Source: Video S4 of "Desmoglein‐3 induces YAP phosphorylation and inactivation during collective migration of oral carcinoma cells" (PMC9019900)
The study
The authors compare Hippo-YAP pathway genes and proteins across human oral keratinocyte lines (normal, dysplastic, carcinoma), then use siRNA knockdown and overexpression to test what YAP, TAZ and the desmosomal cadherin desmoglein-3 do in cell migration.

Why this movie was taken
It is part of the random-migration test in sparse cultures. H413 cells, a human buccal carcinoma line, were transfected with YAP siRNA-1 to deplete YAP. Two days later they were given mitomycin C (3 µg/ml, 3 h) to block proliferation, then filmed. Video S3 is the matching scrambled-siRNA control; Videos S1 and S2 are the same pair in H157 cells. Single panel, greyscale; no fluorescent marker is described for this movie. 10× objective per the methods. The caption gives one frame every 10 min for 24 h (the general methods say 20 min; 147 frames fit 10 min). Played at 10 frames per second. No clock or scale bar.

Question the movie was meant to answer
How do sparsely seeded H413 cells move over a day after YAP siRNA, compared with scrambled-siRNA control cells?

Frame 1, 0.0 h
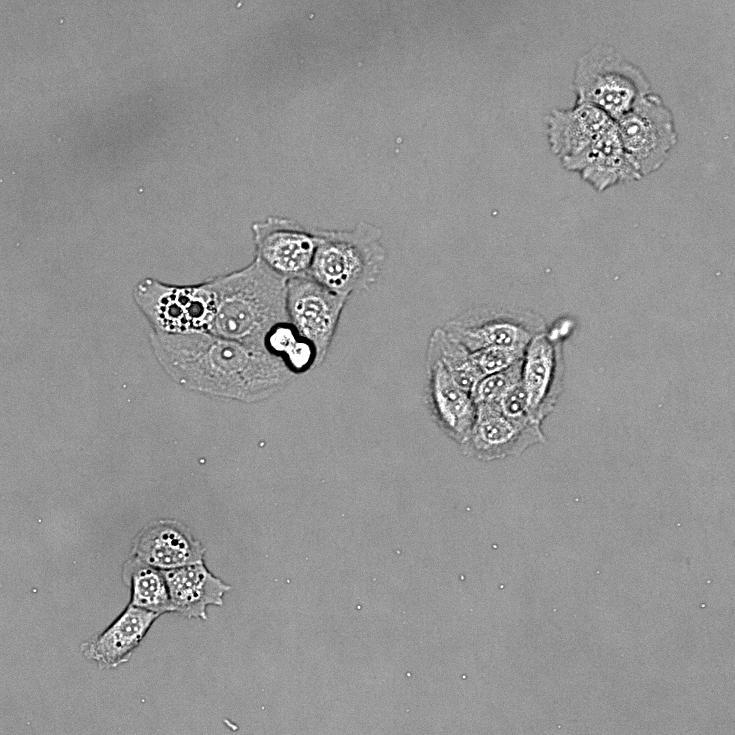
These H413 cells are carcinoma keratinocytes that still behave as an epithelium: even seeded sparsely, they sit in four separate islands of about four to eight cells, with none clearly alone. Within an island, cadherin-based junctions, including desmosomes, normally couple neighbours, while actin-driven lamellipodia at free edges pull on the substrate. Whether a cell crawls away, drags its neighbours or stays put depends on the balance between the two. YAP, with TEAD factors, drives genes for adhesion, cytoskeleton and growth, and in sparse cells it is usually nuclear and active. The siRNA should have lowered it, though nothing here reports the knockdown. Mitomycin C crosslinks DNA, so spreading should mostly reflect movement rather than new cells.

At the start, the islands are attached and cohesive, with tight cell borders inside and thin, ruffled lamellae around the outside. The eight-or-so-cell island is compact and rounded, suggesting protrusions that pull in opposing directions. The lower-left island has an elongated cell extending outward, a possible leader. In the largest island, two cells are very broad and flat, and a neighbour is full of vacuoles or droplets, probably stressed. The rounded, refractile pair there could be a late division or dying cells; later frames should decide.

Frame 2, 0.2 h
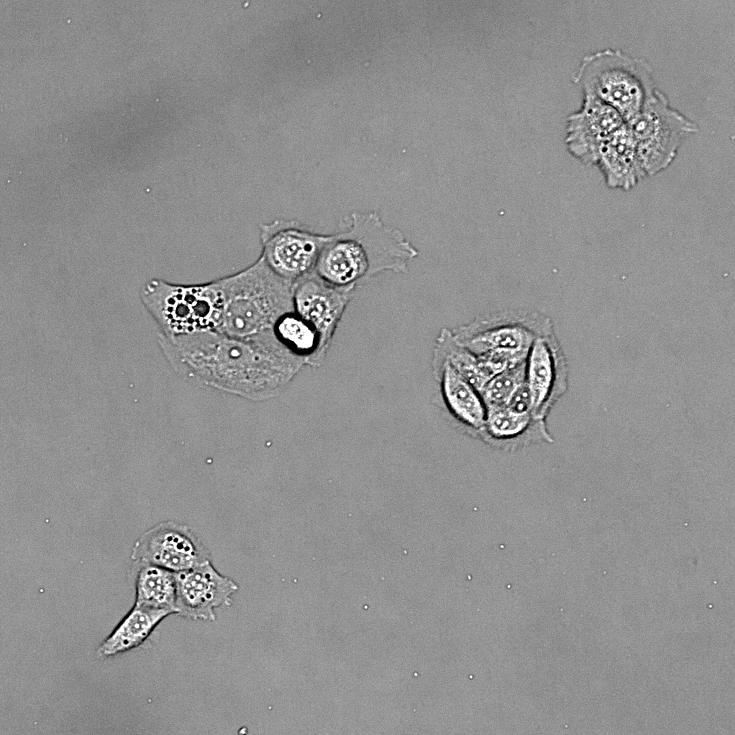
The free-edge cells are remodelling their protrusions within ten minutes, while their cell-cell junctions hold: all four islands remain intact. In the largest island, the outer cell opposite the vacuolated one has pushed out a broad, thin lamella, probably by Rac- and Arp2/3-driven actin assembly, but its nucleus has hardly moved. That is protrusion without body translocation so far; the whole field's common shift is stage drift.

Elsewhere contraction dominates. The elongated cell I called a possible leader has lost much of its outer lamella and become narrower and more refractile, which weakens that reading for now. In the round island, the outer cell bodies have thickened and drawn inward while a thin skirt stays spread, consistent with myosin-driven tension, although focus may exaggerate the contrast.

The refractile pair is now a shorter oval with a shallower waist. Daughters pressing together, a regressing cleavage furrow or dying cells could each explain this; neither half has respread.

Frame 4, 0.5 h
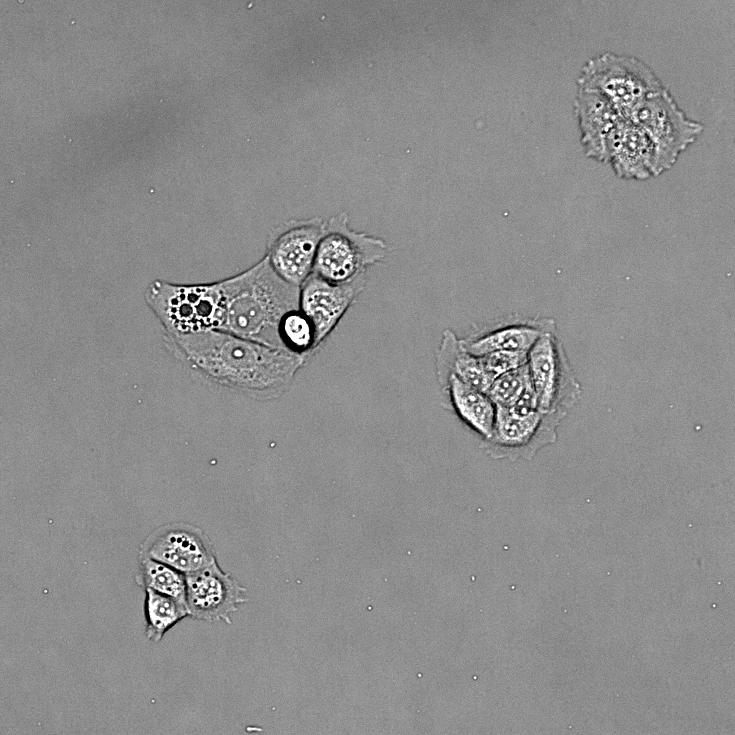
The island edges are cycling through protrusion and retraction, and the junctions are strong enough that pulling draws cells together rather than apart. In the lower-left island, the elongated cell shortens over two successive frames and its nucleus moves toward its neighbours, leaving a compact four-cell cluster. My leader reading now looks wrong for this interval: its outer end behaves like a retracting tail, probably through actomyosin contraction as adhesions release.

The largest island's broad lamella has also mostly collapsed and its cell has drawn closer to its neighbour, so that protrusion did not become lasting traction. The round island does the reverse: its outer cell bodies flatten while its lower skirt widens, so the earlier inward tension was transient. The upper-right island stays spread, its outline becoming more rounded overall.

The refractile pair has lost its waist and become one compact, still-bright body. Furrow regression or a shrinking dying cell now fits better than two separating daughters, though overlap remains possible.

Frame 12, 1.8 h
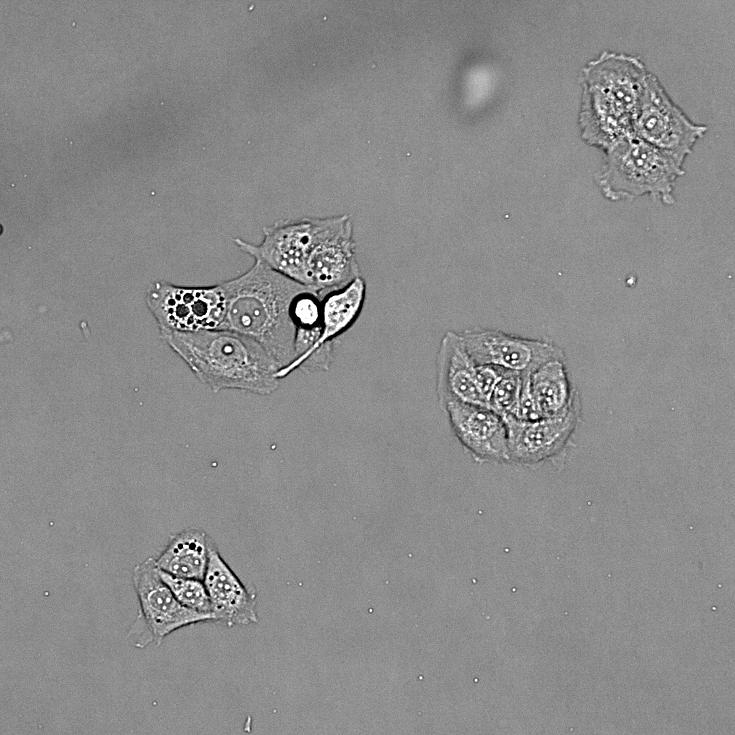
The islands stay whole, but their cells now rearrange within them. In the lower-left island, the former tail-bearing cell respreads and pushes a lamella outward, the right-hand cell elongates and the middle cell becomes wedged between neighbours. Junctions are evidently being remodelled while contact is kept. The lowest cell of the upper-right island advances outward and stretches that island, with a notch forming beside it. The round island's cell bodies gradually flatten into its skirt with little net displacement, suggesting tension is relaxing as adhesion spreads.

In the largest island, the upper pair's long process at 0.7 h retracts by 1.0 h, another failed protrusion. The cell below them draws out a thin tail, then between 1.3 and 1.8 h contracts into a thick, refractile spindle, loosening its contact with them; strong actomyosin contraction is likely.

The refractile body stays rounded, but a flat cell now shows beside it. This could be a respread partner or a previously hidden neighbour, so furrow regression is less secure than I suggested.

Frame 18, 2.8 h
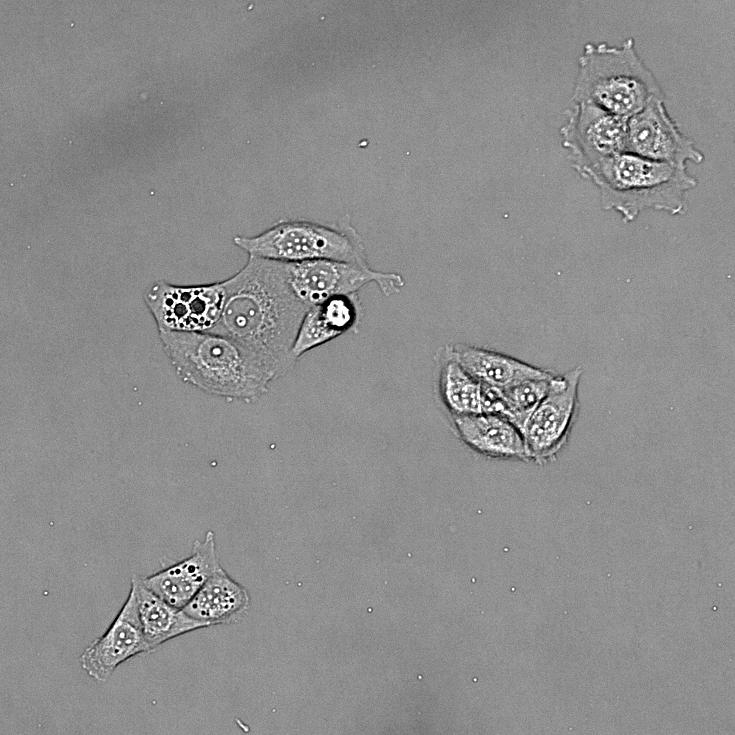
The largest island has lost a cell. The contracted spindle cell rounds up completely by 2.0 h, withdraws its tail by 2.1 h and is gone ten minutes later, too soon to have respread, so it probably detached. Cell death or rounding for mitosis could each have released it; no division is visible. The cells beside the gap spread, and the lower of the upper pair builds a fork-tipped process outward. The remaining refractile body shifts over the flat cell but stays one bright, rounded body, so a still-rounded daughter beside its respread sister fits as well as a dying cell.

In the lower-left island, the outer cell's nucleus now follows its lamella outward, pulling the cluster into a chain. That revives the leader reading, with traction transmitted through intact junctions. The upper-right island also elongates as cells at opposite ends spread apart. The round island instead becomes compact and angular, its skirt narrowing and borders thickening, so the tension I thought was relaxing has returned.

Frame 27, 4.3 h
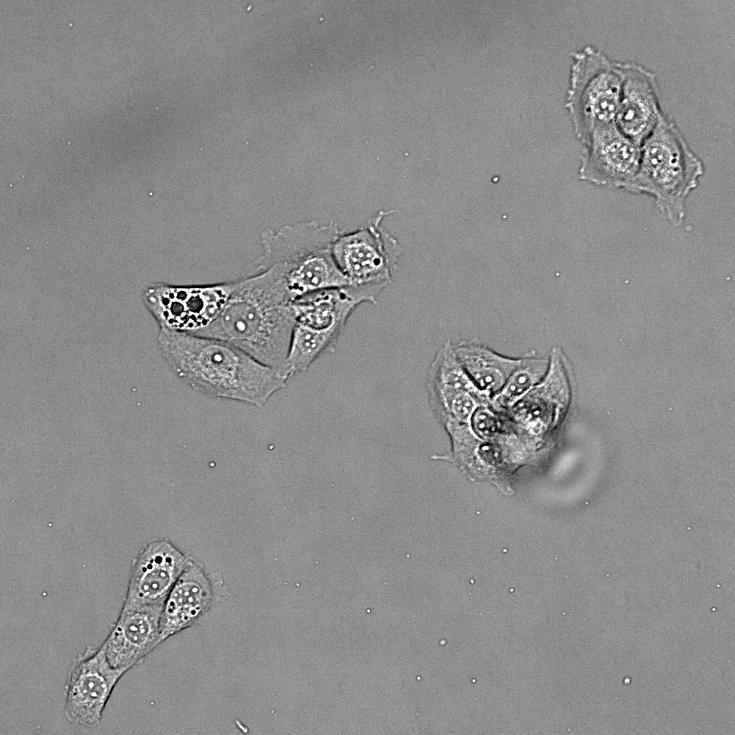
The refractile cell is recovering: its bright body shrinks and flattens from 3.3 h, and two flat cells lie there by 4.3 h. A respread daughter or a temporarily rounded cell is therefore likelier than a dying one. Engulfment by its neighbour is possible, since a crescent rims the upper round body.

Traction now moves cell bodies. In the lower-left island, the leader's nucleus advances steadily, about twice its own diameter since 2.8 h, the next cell follows and the rear pair swings into line, so junctions probably transmit its pull through a narrowing neck. In the largest island, the uppermost cell retracts its rear process by 3.3 h and moves outward behind a curved lamella, while its neighbour's forked process bends back and is no longer distinct by 3.9 h. The vacuolated cell stays put.

The upper-right cells pivot together by about 55°, turning a diamond into a staggered two-by-two while keeping the same neighbours and hardly shifting as a group. The round island extends downward, its upper edge concave between anchored corners, suggesting tension; the blur over it is probably floating material, not lysis.

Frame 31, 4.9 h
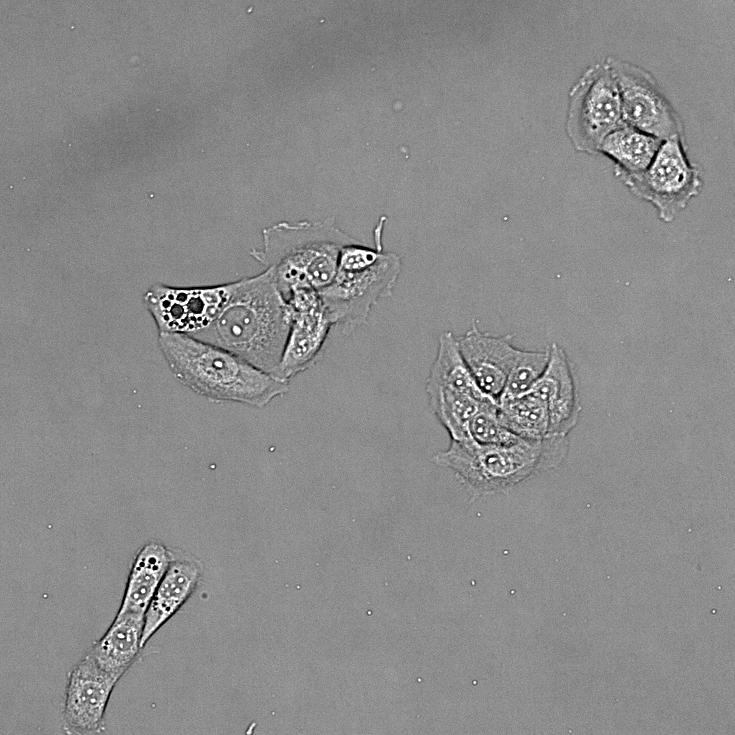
Tension and spreading are now trading places between neighbouring cells. In the largest island, the outermost cell contracts steadily into a small, refractile body, recognisable by its dark droplet. A single thin stalk stays fixed at its outer corner, probably a retraction fibre left where the edge was still attached. A broad, granular lamella spreads beside and below it, either its own or a neighbour's pushing underneath.

In the lower-left island, the leader's nucleus nearly stalls while the follower closes up and the narrow neck thickens. The rear pair lengthens and narrows, with a cleft deepening between them, so traction probably still passes through the remaining contacts.

The round island's cells are intact once the blur clears, which supports floating material over lysis. Its lowest cell spreads widely, and lamellae partly fill the concave upper edge. In the upper-right island, the lower-left cell is drawn inward as its neighbours spread.

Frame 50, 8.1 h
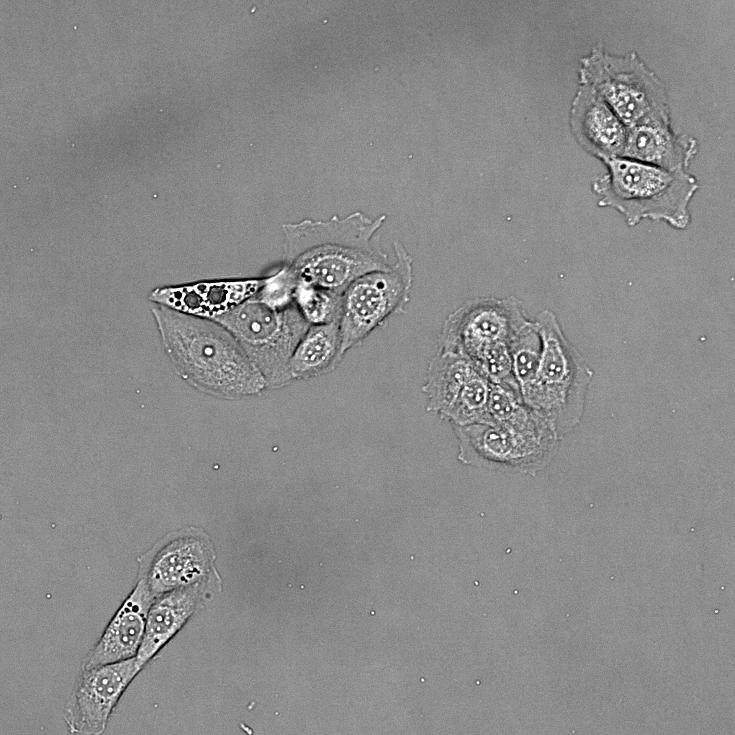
The carcinoma cells keep changing position while staying attached, so motility goes mainly into rearranging the islands. In the largest one, the contracted droplet-bearing cell loses its stalk and respreads by 5.9 h into a broad, flat cell. Its body merges with the lamella below, so the contraction was reversible and that lamella was probably its own. The two recovering cells separate into polygonal neighbours with clear nuclei, which argues against engulfment. The vacuolated cell narrows into a refractile wedge, probably under tension. The bright bodies beside it at 8.1 h are probably floating material, since similar blurs come and go elsewhere.

In the lower-left island, the leader stalls and edges back; the large-droplet rear cell slides alongside the follower, and the other rear cell spreads a lamella away from the leader. Leadership was therefore temporary.

The round island's upper cells fill its concavity and move outward as its lowest cell draws in. The upper-right island reverses its earlier pivot: from about 5.8 h all four cells swing back together by roughly 60° into a diamond, with ruffled lamellae at both ends. Coherent turning suggests their tractions are coupled through intact junctions.

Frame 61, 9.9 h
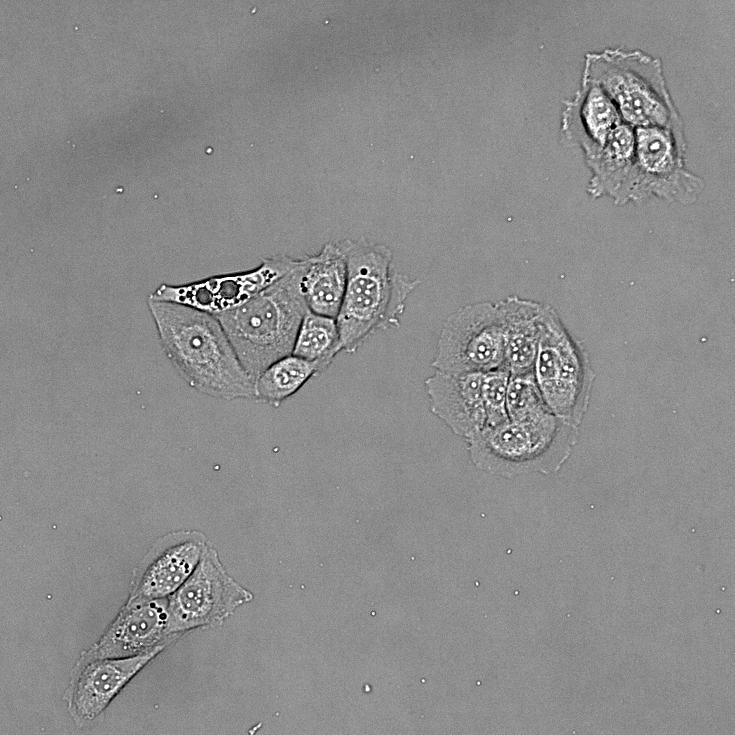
The carcinoma cells keep rearranging without breaking contact, so junctions are probably being dismantled and rebuilt as opposing tractions shift. In the lower-left island, the follower reverses, sliding up beside the rear cell and spreading a pointed lamella sideways by 9.9 h. The droplet-bearing cell fills the space behind it, broadening its contact with the former leader, which makes little headway.

The upper-right cells pivot about 25° further in the same sense, completing roughly a quarter-turn since 5.8 h and ending as a two-by-two. They keep their order around the centre, so this is group turning more than neighbour exchange. A pointed tip stretches the group at 9.2–9.5 h and then retracts.

In the round island, an upper cell becomes refractile around 8.7–8.9 h and flattens by 9.5 h. No daughter appears, so this was probably reversible contraction; an inner cell meanwhile moves out beside it. The two right-hand cells, divided by a clear border earlier, lose its last visible stretch by 9.5 h as their nuclei press together. Overlap or fusion could explain that.

The largest island's upper cell loses its broad lamella and narrows, while the two recovered cells shift toward the opposite edge. The bright bodies vanished by 8.2 h, leaving intact cells, which settles them as floating material.

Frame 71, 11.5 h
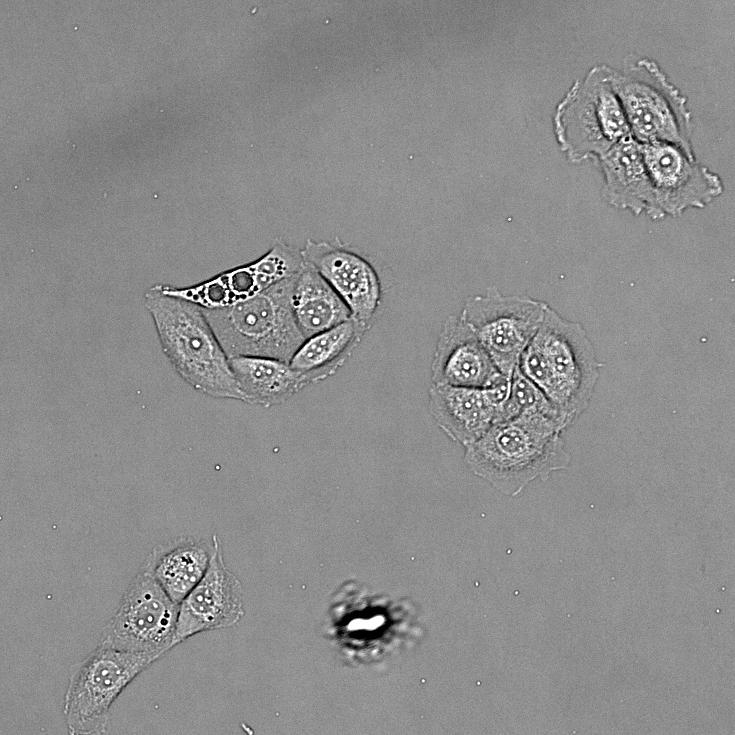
The islands now remodel mostly along their rims and at internal junctions, with little net travel. In the largest island, the two recovered cells flatten and lengthen along the free edge opposite the vacuolated cell, wrapping the broad cell behind them. A lamella fans out above the two upper cells around 10.2–10.5 h, and the single-droplet cell extends another at 11.2 h but is compact again by 11.5 h, so these adhesions probably fail to mature before contraction pulls the edge back.

In the round island, the outer cells begin to shift the same way around its centre, by about 20° on the left and 10° or less elsewhere, and the borders converge into a rosette, suggesting junction shortening. A narrow central cell becomes hard to follow; squeezing, overlap or early extrusion are all possible. The right-hand pair still shows two nuclei with no border between them. Because they were separate neighbours earlier, overlap or fusion is likelier than one cell that was binucleate all along.

In the lower-left island, the sideways lamella has retracted; the former leader extends outward while its nucleus stays back. The upper-right cells spread opposing lamellae, which probably largely cancel.

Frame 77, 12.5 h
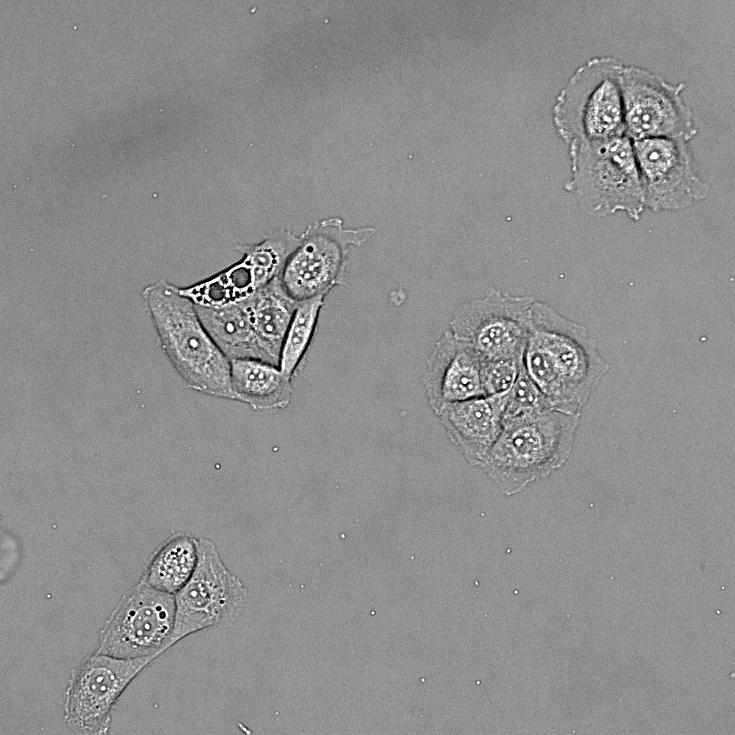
The largest island is tightening, its cells packing inward faster than their protrusions carry them out. The droplet-speckled upper cell gives up the free edge: its nucleus moves in beside the central cell's, while the vacuolated and single-droplet cells meet across the place it left. The single-droplet cell sends a lamella outward from 11.7 h, yet its nucleus moves toward the vacuolated cell and a narrow forward process remains by 12.5 h. Below it, the recovered cell loses its rim lamella, swings inward and becomes a refractile spindle, while the broad central cell is compressed. Actomyosin tension, transmitted through intact junctions, is the likely cause; weakened edge adhesion could also contribute.

In the round island, the central cell that was hard to follow reappears with a clear nucleus beside its narrow neighbour, which argues against extrusion. The outer cells keep edging the same way, by about 10°. The right-hand pair of nuclei still has no border between them.

The upper-right cells retract one pointed lamella after 12.2 h and fill the opposite notch, settling so that all four nearly meet at one point. In the lower-left island, the sideways cell's spike broadens into a rounded lamella, while the former leader's nucleus again barely advances.

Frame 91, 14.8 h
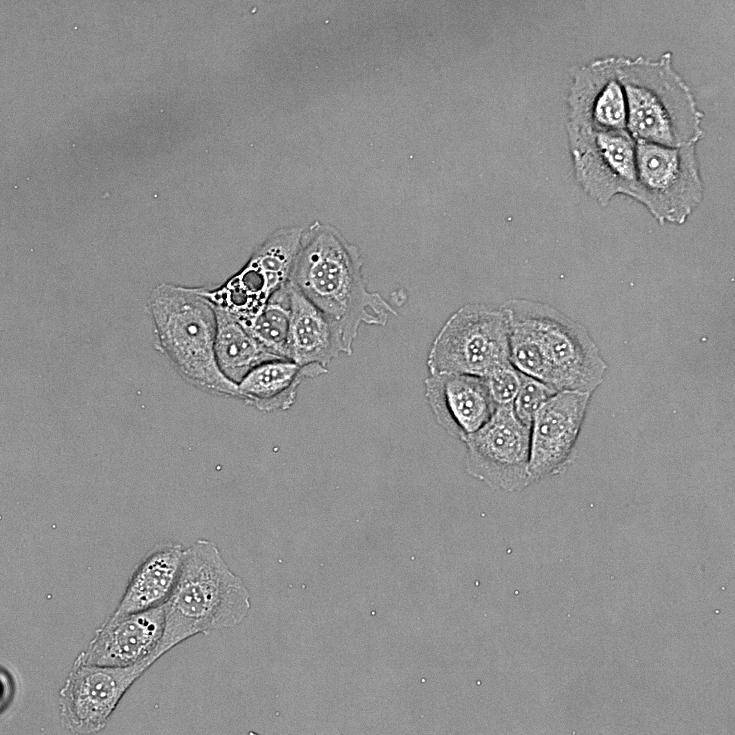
The round island is now turning as a group. Its outer cells shift the same way around the centre by about 25° on average, the lower ones most, while the two small central cells stay at the hub. Coherent turning of this kind probably needs neighbours to align their traction through intact junctions; freely growing T84 epithelial clusters also rotate, held together by their junctions (PMC9943890). The right-hand pair of nuclei is carried along with no border between them, but the two are starting to spread apart, so whether they share one cytoplasm stays open.

The largest island relaxes from its tightening. The refractile spindle respreads by 13.3 h and becomes polygonal, so its contraction was reversible, while the cell below lengthens into a bright lens beneath a taut, curved border. The single-droplet cell repeatedly extends and trims lamellae, with only a small outward shift of its nucleus.

In the lower-left island, the two droplet-bearing cells slide toward the former leader, which itself advances slightly. The upper-right cells stretch briefly around 13.3 h, then rebroaden; their lamellae widen while their bodies stay clustered, so opposing pulls probably still cancel.

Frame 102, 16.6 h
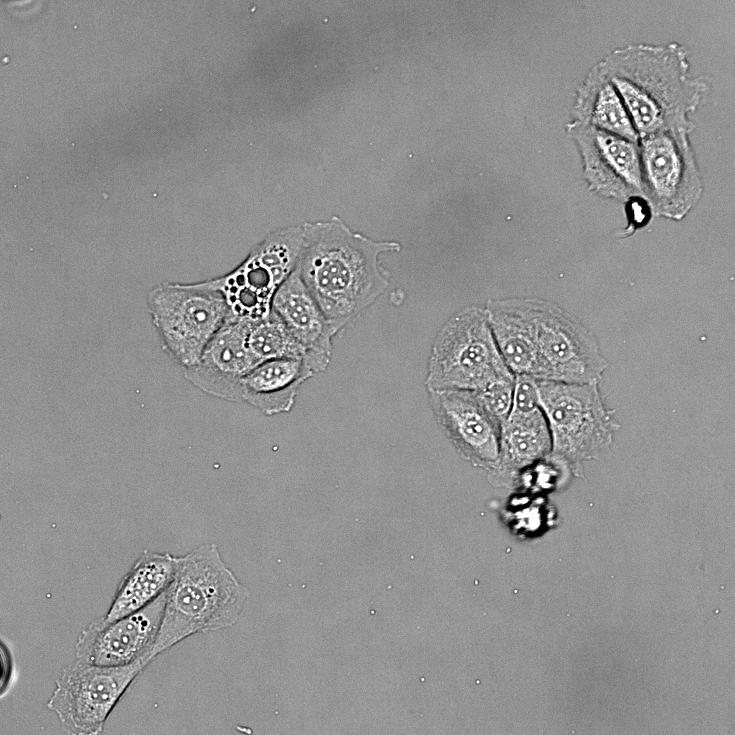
The round island keeps turning in the same direction, more unevenly than before. Its left, lower and right-hand cells move around the centre by roughly 20° and the two hub cells turn about each other by about as much, while the upper-left cell and the outer nucleus of the right-hand pair barely advance. Traction is probably uneven around the rim: the leading right-hand cell spreads a spiky lamella outward, while the lowest cell narrows into a wedge between taut borders. The paired nuclei move further apart with no clear border between them, as two overlapping cells sliding past each other might do, or two nuclei in a stretched, shared cytoplasm.

In the largest island, the left-hand cell gives up its long lower extension by 16.6 h, and the inner cell it wrapped around now reaches the free edge. The single-droplet cell loses its lamella by 15.8 h and regrows it, with little nuclear advance.

The upper-right cell bodies narrow as their upper lamella widens, so spreading again outpaces translocation. The lower-left chain barely moves. The dark, refractile clumps appear and vanish while the island cells all remain, so they are probably floating debris or dead cells.

